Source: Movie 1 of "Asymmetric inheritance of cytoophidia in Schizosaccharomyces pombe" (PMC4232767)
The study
The authors tag CTP synthase, the enzyme that makes the nucleotide CTP, with YFP in S. pombe and image fixed and living cells by confocal microscopy. In other organisms this enzyme is known to gather into filamentous structures called cytoophidia; the authors ask where such structures lie in fission yeast, how they behave and what happens to them at division.

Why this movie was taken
It is a short, fast live recording of a single rod-shaped cell. CTP synthase-YFP is expressed from its own promoter at its own locus, as the only copy of the gene; no drug or other treatment is described. Cells were grown in rich medium and filmed in a glass-bottomed dish with a 63x objective. There is one greyscale panel, where brighter means more CTP synthase-YFP; there is no separate marker for the nucleus or cell wall. Frames are about 5 s apart for about 10 min; the clock is printed at the top and a 0–10 µm scale at the bottom.

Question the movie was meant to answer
How is CTP synthase-YFP distributed in a living cell, and what, if anything, happens to its position and shape over several minutes?

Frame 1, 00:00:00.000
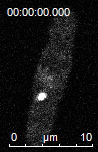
This fission yeast cell keeps its CTP synthase in two pools: a dilute one spread along the rod and one dense assembly. The enzyme makes CTP from UTP, using ATP and glutamine nitrogen, to supply RNA, DNA and phospholipid synthesis. From other work, it can polymerise, and the polymers bundle into cytoophidia, which may store enzyme or tune its activity. Because the YFP-tagged copy is the only one and has its own promoter, the signal should report the whole enzyme population at near-native levels, provided the tag does not itself promote assembly.

Here the weak, grainy signal fills a cell roughly 3 µm wide and over 15 µm long, probably late in its cycle, though no septum or nuclear marker confirms this. The assembly, about 1 µm across, lies a couple of micrometres from mid-cell, toward one side. It is probably a cytoophidium, either short or seen partly end-on; saturation hides its internal structure. A faint brighter patch near mid-cell could be nuclear enzyme or a second, out-of-focus structure; its compartment cannot be assigned.

Filming every 5 s will test whether the assembly is anchored, jiggles within a confined space or travels, and whether it bends, elongates, splits or exchanges visibly with the dilute pool.

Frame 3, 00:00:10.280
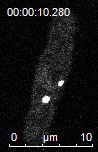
The cell holds at least two dense CTP synthase assemblies, not the single one I described, and they are mobile in depth as well as in the plane. The first softens and loses some of its saturated core at 5 s without vanishing, then is compact again by 10 s, about 0.65 µm further toward the cell's midline. A small tilt or move in depth explains this better than loss and regain of enzyme.

The second, slightly elongated and under 1 µm long, appears near the opposite side of the cell, about 2.6 µm away. It probably drifted into focus: a part of the mid-cell patch about 0.9 µm from its position brightens 5 s earlier, the first assembly shows no clear shrinkage and the dilute pool no obvious drop. Splitting or new polymerisation is therefore less likely, though saturation could hide a modest loss.

The rest of the faint mid-cell patch persists once the second assembly is sharp, so it is probably not only that assembly's blur; nuclear enzyme remains possible. Thermal jostling and cytoplasmic stirring could explain these small moves, but two steps cannot exclude cytoskeletal transport.

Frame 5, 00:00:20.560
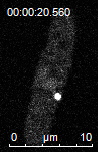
The assemblies roam within the cell rather than staying anchored, and they turn as they go. Over 10 s the larger one apparently crosses about 1.5 µm, in steps of roughly 0.6 and 0.85 µm, to the opposite side of the cell. At 15 s it is a rod about 1.3 µm long, then a compact spot again. A short filament bundle tilting in and out of the focal plane would look like this; movement during the scan could also stretch it. The rod supports the earlier suggestion that the spot was partly end-on.

The smaller assembly approaches to about 1.5 µm, dimming as it does, and is absent as a spot at 20 s. It probably left focus. Fusion is possible, but the remaining spot is no larger, and saturation hides its total enzyme. Its identity is also uncertain, since either assembly could have reached that position.

The broad mid-cell patch stays put while the assemblies move, so most of it is not their glow, though the hidden smaller one may add to it at 20 s. Which compartment each body occupies is unknown. The moves are still too few to separate diffusion from transport.

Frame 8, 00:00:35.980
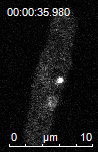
The smaller assembly returns, which makes fusion at 20 s unlikely: both assemblies are separate and saturated at 30 s, about 1.7 µm apart. The returning one is first a weaker transverse streak, then a compact spot 5 s later, as expected for a body crossing the focal plane, perhaps while moving during the scan. Regrowth that fast is less likely.

The larger assembly barely travels for 10 s beside the cell's lateral edge, but its long axis seems to swing from one tilt to the other, so it probably rotates in place. It then shifts about 1 µm and spreads into a dim, micrometre-wide haze at 36 s, probably by leaving focus; dissolution cannot be excluded until it returns. Such pauses and uneven steps suit jostling in crowded cytoplasm, though brief tethering or intermittent transport would also fit.

The mid-cell patch is grainy and hard to see in any one image, but over these first 36 s it stays roughly 1.4 times as bright as the dilute pool elsewhere, even away from the sharp assemblies. A region with more diffuse enzyme, perhaps the nucleus, is therefore plausible, with some out-of-focus signal added.

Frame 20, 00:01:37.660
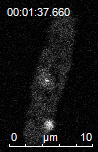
Both dense assemblies persist and move independently, rather than dissolving and re-forming. The larger stays out of focus but within about 0.6 µm of one place from 36 to 67 s, then returns saturated at 77 s as an oval over 1 µm long; this makes the dissolution I left open unlikely. It softens at 87 s and is saturated again at 92 s, having moved only about 0.5 µm. Then, within a single 5 s interval, it jumps about 1.8 µm toward the nearer cell end, its longest move yet.

The smaller assembly dims and shifts by about 1 µm, refocuses beside the lateral edge at 67–77 s, then dims again. By 98 s a thin streak within a haze lies about 1.4 µm across the cell, probably this assembly, though a third body is possible. The pair's spacing grows from about 2.9 to 5.3 µm, so no rigid link holds them together.

A slow phase followed by one long step fits loose caging in crowded cytoplasm, brief tethering and release, or a short motor-driven run; one jump toward an end does not establish directed transport.

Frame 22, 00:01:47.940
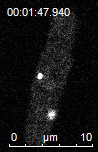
The larger assembly reverses course, which weakens the idea of sustained transport toward the cell end. It moves about 1.3 µm back toward mid-cell in two similar steps, undoing much of its earlier 1.8 µm run. It dims to a broad haze at 103 s and brightens again at 108 s, so it probably dipped out of focus on the way. Back-and-forth motion suits jostling in the cytoplasm, though bidirectional or intermittent transport could also produce it.

The body seen as a streak resolves into a saturated spot about 0.9 µm away, near the lateral edge, and then moves barely 0.15 µm. This supports its being the smaller assembly refocusing. Its pause while the larger one keeps moving suggests local caging or brief tethering, not whole-cell drift.

Very faint signal remains near mid-cell with both assemblies elsewhere. If real, it is nuclear enzyme or a third, out-of-focus body, but it barely exceeds the noise.

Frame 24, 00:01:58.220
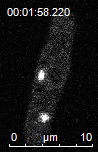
The two assemblies now behave differently: one turns almost in place while the other wanders. The assembly beside the lateral edge ends within about 0.2 µm of where it began, yet changes from a compact spot to a rod about 1.3 µm long, roughly parallel to the cell's long axis. Most of that change comes in the last 5 s, so a short filament bundle tilting into the focal plane is likelier than polymerisation; movement during the scan could also lengthen it. Even as a rod it covers less area than the other assembly, so I still call it the smaller, though the other is slightly out of focus.

The other fades to a haze, then brightens while shifting about 1 µm in total, mostly across the cell. It probably left focus and returned.

A rounded dim area of roughly 1.5 µm persists beside the rod and next to the brighter mid-cell zone. It could be a vacuole poor in enzyme. If the bright zone is nucleoplasm, it could instead be the nucleolus of the same nucleus. Crowding against such a structure might restrain the rod, but its compartment remains unresolved.

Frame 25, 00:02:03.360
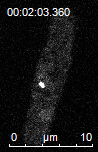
The assembly beside the lateral edge breaks out of its pause, so whatever restrained it was weak or brief. It is probably the same body, now about 1.1 µm closer to the other assembly and still near that edge. Its long axis has swung from roughly parallel with the cell to oblique, and its visible length has fallen from about 1.4 to 0.9 µm. Turning or tilting of a short filament bundle explains this better than loss of enzyme, because the spot remains saturated and sharp. A faint brighter patch at its former site leaves another possibility: the original rod lost focus there while a different body came into focus.

The other assembly dims to a broad, barely visible haze at nearly the same place. It has probably left the focal plane, as it has before; dissolution is less likely but cannot be excluded until it returns. A sudden step after a pause suits escape from local crowding, though release from a tether or a transport burst would look the same.

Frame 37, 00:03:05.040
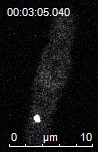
Both assemblies come and go from focus, and the larger crosses the cell and then lingers near the opposite lateral edge. As a haze it moves about 1.4 µm across between 123 and 128 s, is nearly lost at 134 s and is saturated again at 139 s. Until 180 s it moves at most about 0.75 µm per 5 s. It becomes a haze at 159 s, partly recovers at 164 s, blurs again nearer mid-cell, and is compact and saturated at 180 s. It then moves about 1.2 µm endward in 5 s. Repeated blur and recovery fit defocus better than dispersal and reassembly.

The smaller assembly is lost by 128 s. A faint patch about 1.1 µm from its last site at 134 s may be it leaving focus. At 149 s a compact spot returns within about 0.4 µm of its 123 s position, probably the same body, and is lost again within 5–10 s. Its dissolution at 134 s is therefore unlikely.

Reversals within a small region favour loose confinement over sustained transport for the larger body. A broad brighter mid-cell zone persists between these visits, so regional diffuse enzyme, perhaps nuclear, becomes more plausible; the hidden smaller assembly's blur could contribute.

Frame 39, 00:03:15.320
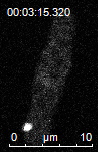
The assembly leaves the neighbourhood where it had lingered and reaches the cell's periphery, so whatever confined it was not a fixed cage. It stays saturated throughout, making its identity fairly secure here. It first moves about 1.1 µm, mostly across the cell to the lateral edge, then about 0.7 µm along that edge toward the nearer cell end. The change of direction suggests that the cell boundary blocks further sideways movement while leaving it free to slide along the edge. Random jostling against that boundary could produce this path, and so could brief transport along a cortical cytoskeletal track; two steps cannot separate them.

It remains roughly 1 µm across with only a softer, slightly broader outline, probably from tilt or slight defocus rather than growth. The faint mid-cell zone persists nearly 6 µm away, so this assembly is not its source. Regional diffuse enzyme, or blur from the second assembly, still not clearly visible, remain possible.

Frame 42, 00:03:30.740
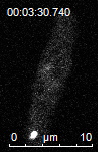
The assembly goes on toward the nearer cell end, then stalls and turns within about a micrometre of it, so CTP synthase assemblies are not limited to the cell's middle. It stays saturated throughout, which makes its identity fairly secure. It first moves only about 0.4 µm, then about 1.1 µm obliquely toward the end and away from the lateral edge, and finally about 0.3 µm back. That inward turn weakens my suggestion of a cortical track, although the path could follow the rounded end. A slow step, a long one and a small recoil fit jostling in confined cytoplasm, while a brief transport burst remains possible.

Its outline changes from irregular and about 1 µm wide to a compact oval tilted the other way, probably through rotation and refocusing rather than enzyme loss.

Near mid-cell, a faint patch brightens more than 1 µm from its earlier position. If real, this shift suits an out-of-focus second assembly better than fixed nuclear enzyme, but it barely exceeds the noise.

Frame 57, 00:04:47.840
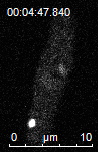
The assembly near the cell end wanders back and forth without settling there, so the end is neither a fixed anchor nor an obvious transport destination. Over 77 s its path sums to about 6.6 µm, yet it ends only about 1.4 µm away, back toward mid-cell beside the lateral edge. It moves inward until 236 s, jumps back endward by 247 s, then moves inward again, in steps of up to about 0.8 µm per 5 s. Such reversals favour thermal jostling or cytoplasmic stirring within local confinement, although bidirectional transport remains possible. It spreads into a speckled haze at 262 s, is saturated again at 267 s and becomes a flattened oblique rod at 278 s, as expected for a short filament bundle tumbling through the focal plane.

Meanwhile the smaller assembly comes into focus at mid-cell. The faint patch resolves into a compact spot at 221 s, weakens to streaks at 226 s and is sharp again at 231 s, so the patch did mark a second dense body. It is then out of sight for about 50 s and reappears at 288 s, hazy, about 1.6 µm across the cell. The broad mid-cell glow persists while it is sharp, so regional diffuse enzyme, perhaps nuclear, probably contributes separately.

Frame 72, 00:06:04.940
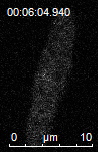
Both CTP synthase assemblies drop out of view, most likely by moving above or below the thin optical section. The one near the cell end becomes a dim haze over 1 µm wide within 10 s, almost in place, and is gone by 313 s. The fainter mid-cell patch has gone by 298 s, and neither clearly returns by 365 s. Spreading before disappearance fits defocus, as in earlier episodes that reversed, but this is the longest absence of both. A small focus drift could remove them together. Disassembly is less likely, since the dilute pool does not obviously brighten, but it remains possible until they return; saturation hides how much enzyme they held.

The broad, slightly brighter mid-cell zone persists through about 350 s without either assembly in focus. This strengthens the case for regional diffuse enzyme, perhaps nuclear, although blur from a hidden assembly could still contribute. A small dim area beside it at 298–313 s might be a vacuole or another enzyme-poor compartment.

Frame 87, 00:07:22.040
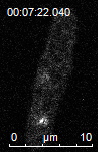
Both CTP synthase assemblies come back, so their joint absence was most likely travel out of the optical section rather than disassembly. The larger reappears within 5 s, bright but hazy at 370 s, and is saturated and sharp at 375 s beside the lateral edge. Building so dense a body that fast, with no obvious drop in the dilute pool, is less likely, though its identity after a minute's absence is only probable. Its first steps, about 0.8–1 µm each, double back while its long axis swings. It keeps moving to and fro by roughly 0.5–0.9 µm per 5 s until about 421 s, alternating between a saturated spot and a speckled haze, and only then slows to 0.1–0.4 µm.

The smaller assembly emerges near mid-cell at 386 s, clearest at 391 s, then weakens. It is sharp again at 416–421 s, moves about 1.2 µm, and is saturated at 437 s near the same lateral edge the larger had touched, before blurring. The spacing varies from about 3.2 to 5.4 µm, again showing independent motion.

The broad mid-cell zone stays brighter than the cytoplasm through these comings and goings. The spot adds to that glow but does not account for it, so nuclear diffuse enzyme remains plausible.

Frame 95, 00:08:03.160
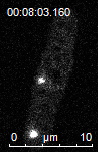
The two assemblies move independently in depth as well as in the plane. One is compact while the other is hazy at 457 s, this reverses at 462 s, and both are saturated at 467 s. A shared focus drift with a fixed depth offset would not readily give that sequence.

The mid-cell assembly brightens and fades repeatedly but stays within about 1.2 µm beside the lateral edge, as expected if it is loosely caged and bobbing through the optical section. Repeated rebuilding within 5 s is less likely. The other shifts by 0.2–0.7 µm per 5 s until 478 s, then moves about 1.8–1.9 µm toward the nearer cell end in one 5 s interval, widening the spacing from about 5 to 6.5 µm. Such a jump is large for the diffusion implied by its earlier steps, so release from a cage, streaming or a brief motor-driven run is plausible.

The mid-cell zone remains about 1.5 times as bright as the cytoplasm while both assemblies are sharp elsewhere, beside a rounded area with only about half the cytoplasmic signal. That pairing suits an enzyme-rich nucleoplasm beside an enzyme-poor nucleolus, although a vacuole next to the nucleus remains possible.

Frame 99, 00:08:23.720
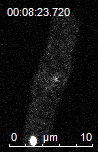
The assembly near the cell end stays there after its 1.9 µm jump, adding to the endward movement instead of recoiling. It barely moves for 5 s, shifts about 0.8 µm toward the end, then makes smaller sideways moves of about 0.3 and 0.6 µm. Remaining saturated throughout, it alternates between a compact spot and an oblique or lengthwise oval up to 1.2 µm long, as expected for a short filament bundle turning within crowded cytoplasm. A motor-driven run into the end remains possible, but the late sideways moves fit local jostling better.

The mid-cell assembly slides about 0.6 µm along the lateral edge, becoming sharp and saturated at 488 s, then vanishes within 5 s into a faint haze. By 504 s a dim, speckled spot lies about 1.9 µm across the cell, probably this body partly out of focus, though another cannot be excluded. If so, it escaped the local caging I inferred. That spot abuts the earlier enzyme-poor area, so the area may be an organelle it can skirt or pass over, still unidentified.

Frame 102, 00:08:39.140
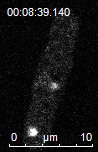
The assembly near the cell end drifts back toward mid-cell, so its earlier 1.9 µm run ended in neither capture nor sustained transport. It takes steps of about 0.6, 0.25 and 0.6 µm, losing roughly 1 µm of that endward gain. Still saturated, it changes from a lengthwise oval to a transverse one about 1.2 µm long, then to an irregular spot with a soft rim. A short filament bundle tumbling and tilting slightly out of focus fits this, and jostling can account for such small steps.

The mid-cell assembly loses its distinct spot for 5–10 s, then reappears brighter about 0.8 µm away, probably after leaving and re-entering the section. Rebuilding that fast is less likely. While it is hidden, a broad, rounded mid-cell zone remains faintly brighter, which could be nuclear enzyme or its blur. A small enzyme-poor area now lies almost where the spot was at 504 s, so the assembly may have passed over or under an organelle, perhaps a vacuole, or the organelle itself moved.

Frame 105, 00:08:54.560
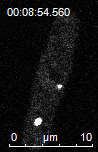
The assembly near the cell end keeps moving back toward mid-cell, covering another 1.4 µm in uneven steps of about 0.4, 0.8 and 0.35 µm and erasing most of its earlier endward run. This inward drift has lasted about 30 s, longer than I would expect from purely local jostling. A biased stretch of random motion away from the end, streaming or weak transport could each explain it. The assembly spreads into a speckled haze at 524 s, then returns as a saturated oblique oval, as expected for defocus.

The mid-cell assembly sharpens as the other blurs, again showing independent movement in depth. It steps 0.6 µm endward, returns almost exactly, then moves toward the lateral edge, changing from a round spot to a short rod and back to a compact spot, probably by tumbling.

With both sharp at 529 and 535 s, this one looks consistently smaller, suggesting a real size difference beyond orientation. Weak mid-cell signal persists away from both, consistent with regional diffuse enzyme.

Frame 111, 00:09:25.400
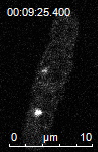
The near-end assembly first breaks off its inward drift, which argues against steady transport. Still saturated, it moves about 0.65 µm back toward the end, pauses, then shifts about 0.7 µm across the cell. By 550 s it is a flat transverse oval after appearing nearly round, as expected for a tumbling filament bundle. By 555 s it spreads into a dim haze roughly 1.3 µm inward, travels about another 1.3 µm toward mid-cell, then backs up 0.7 µm and sharpens, probably after leaving and re-entering the section. Two longer inward steps could reflect streaming or a motor burst, but the haze blurs its position.

The mid-cell assembly slides along the lateral edge, fades over 10 s and is lost. A small spot at 565 s lies about 2.5 µm from its last clear position, near the opposite edge, and is probably this body. The two positions flank a persistent rounded, enzyme-poor area, so it may have gone around or over it. That area adjoins the zone richest in diffuse enzyme and is smaller than a nucleus should be in a cell this wide. A nucleolus, with the bright zone as the surrounding nucleoplasm, fits better than a whole enzyme-poor nucleus; a vacuole also remains possible.

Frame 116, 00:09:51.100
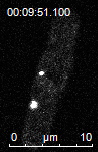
The two CTP synthase assemblies persist as separate, mobile bodies, with no visible fusion or splitting. The larger, saturated throughout, moves about 0.9 µm toward the near end, then makes a 1.8 µm jump back toward mid-cell within 5 s. It then shifts only 0.3–0.6 µm at a time near the lateral edge. Long moves in both directions, separated by slow phases, suit repeated escape from loose caging, though brief motor-driven runs or streaming remain possible.

The smaller assembly apparently crosses about 1.2 µm, fades from view, and reappears as a faint patch at 581 s. It is a saturated, oblique rod by 586 s and a compact transverse spot by 591 s, about 0.5 µm from where it began. Refocusing and tumbling explain this better than rapid rebuilding. With both sharp, it again looks smaller, supporting a real size difference.

The enzyme-poor area stays beside it, with the brighter mid-cell zone alongside, so this assembly probably skirts the edge of a structure rather than crossing it freely. A nucleus whose enzyme-poor part is the nucleolus would give this arrangement, but without a marker a vacuole cannot be excluded.

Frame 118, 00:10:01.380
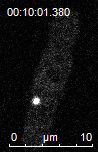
The larger CTP synthase assembly is in a slow phase while the smaller one drops out of view, so the two still move independently. The larger creeps toward mid-cell in two steps of about 0.25 and 0.3 µm, saturated and roughly 0.9 µm across, as expected for a bundle jostling in a loose cage. The smaller, sharp at 591 s, is lost within 5 s, leaving at most a faint haze near its site. It probably left the optical section, as before; the larger lay nearly 4 µm away and did not visibly grow, so fusion is unlikely. Disassembly cannot be excluded without its return.

The rounded enzyme-poor area stays in place beside the brighter mid-cell zone.

Over ten minutes, then, two persistent, tumbling bodies kept to separate territories. The smaller stayed within a round mid-cell area about 3.3 µm across, mostly along its rim and around the enzyme-poor area. The larger ranged between that area and one cell end and never entered it. This suggests one assembly in or on the nucleus and one in the cytoplasm. Their uneven, reversing paths fit random motion within bounds, with the larger's few jumps of about 1.8 µm perhaps driven by motors or streaming.

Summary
CTP synthase makes CTP for RNA, DNA and phospholipid synthesis, and in other work its polymers bundle into cytoophidia. This cell keeps a dilute enzyme pool along the rod and probably two dense, persistent assemblies. The second appears at 10 s, and both are sharp at 30 s. They move independently, pausing, stepping and reversing. The larger reaches the cell end by 211 s, wanders there until about 278 s, and is back there at 504 s after a jump of about 1.8 µm at 478–483 s. By 601 s it has returned toward mid-cell but not past it. The smaller is seen only around mid-cell, for example at 107, 221, 437 and 591 s. Spots repeatedly become rods or hazes and then recover within seconds, as expected for short bundles tumbling through a thin optical section. Neither is clearly visible from 308 to 365 s; the larger is back at 370 s and the smaller by 391 s, so disassembly is unlikely. The dilute pool dims by about a quarter to a third over ten minutes, probably by bleaching. I saw no fusion or splitting. Random motion within bounds explains most of the paths, though brief transport or streaming remains possible.

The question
The movie answers this partly. Distribution and mobility are clear: CTP synthase is dilute throughout the cell, about 1.4–1.6 times brighter in a mid-cell zone, and concentrated in dense bodies (two sharp together at 30, 467 and 529 s), which shift by micrometres over minutes (0, 211, 504 and 601 s). Shape is less certain. Spots become rods about 1–1.4 µm long (15, 118 and 380 s), probably by turning, but saturation, defocus and scan-time motion prevent me from excluding real bending or length change. Identities are inferred across gaps. Compartment is not marked, but the two territories suggest one nuclear and one cytoplasmic assembly. One cell cannot show how typical this is.

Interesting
First, every sighting of the smaller assembly falls within a round mid-cell area about 3.3 µm across, mostly near its rim, while the larger never enters it. The smaller is therefore probably inside the nucleus or attached to its envelope, and the larger cytoplasmic, which could explain why they never visibly fuse. Cytoophidia have been reported in both compartments of fission yeast [PMC11432714], and in the authors' movie of neighbouring cells a small assembly traces a similar arc or ring in at least one other cell. Confidence is moderate to high for a nuclear association, low for inside versus outside; test with a nuclear-envelope marker and fast z-stacks.

Second, that area contains an enzyme-rich crescent beside a rounded enzyme-poor part roughly 1.5 µm across (118, 467 and 565 s). The crescent stays brighter than the cytoplasm even when both assemblies are gone (308–365 s), so it is not just their blur. It looks like nucleoplasm beside the nucleolus; in other work on this yeast, 40-nm nuclear particles are also kept out of the nucleolus [PMC9410708]. A vacuole is the main alternative for the dark part; test with nucleolar, chromatin and vacuolar markers.

Third, the larger assembly makes three jumps of about 1.8 µm in 5 s (92–98, 478–483 and 571–576 s), two endward and one back, when its typical step is about 0.5 µm. Simple diffusion at its usual rate should almost never give these. Other work links cytoophidium transport in fission yeast to the myosin V Myo52 [PMC11432437], so brief motor runs are plausible, but streaming or escape from crowding would also fit. Test with faster 3D tracking, inert particles of similar size, loss of Myo52, and actin or microtubule depolymerisation.

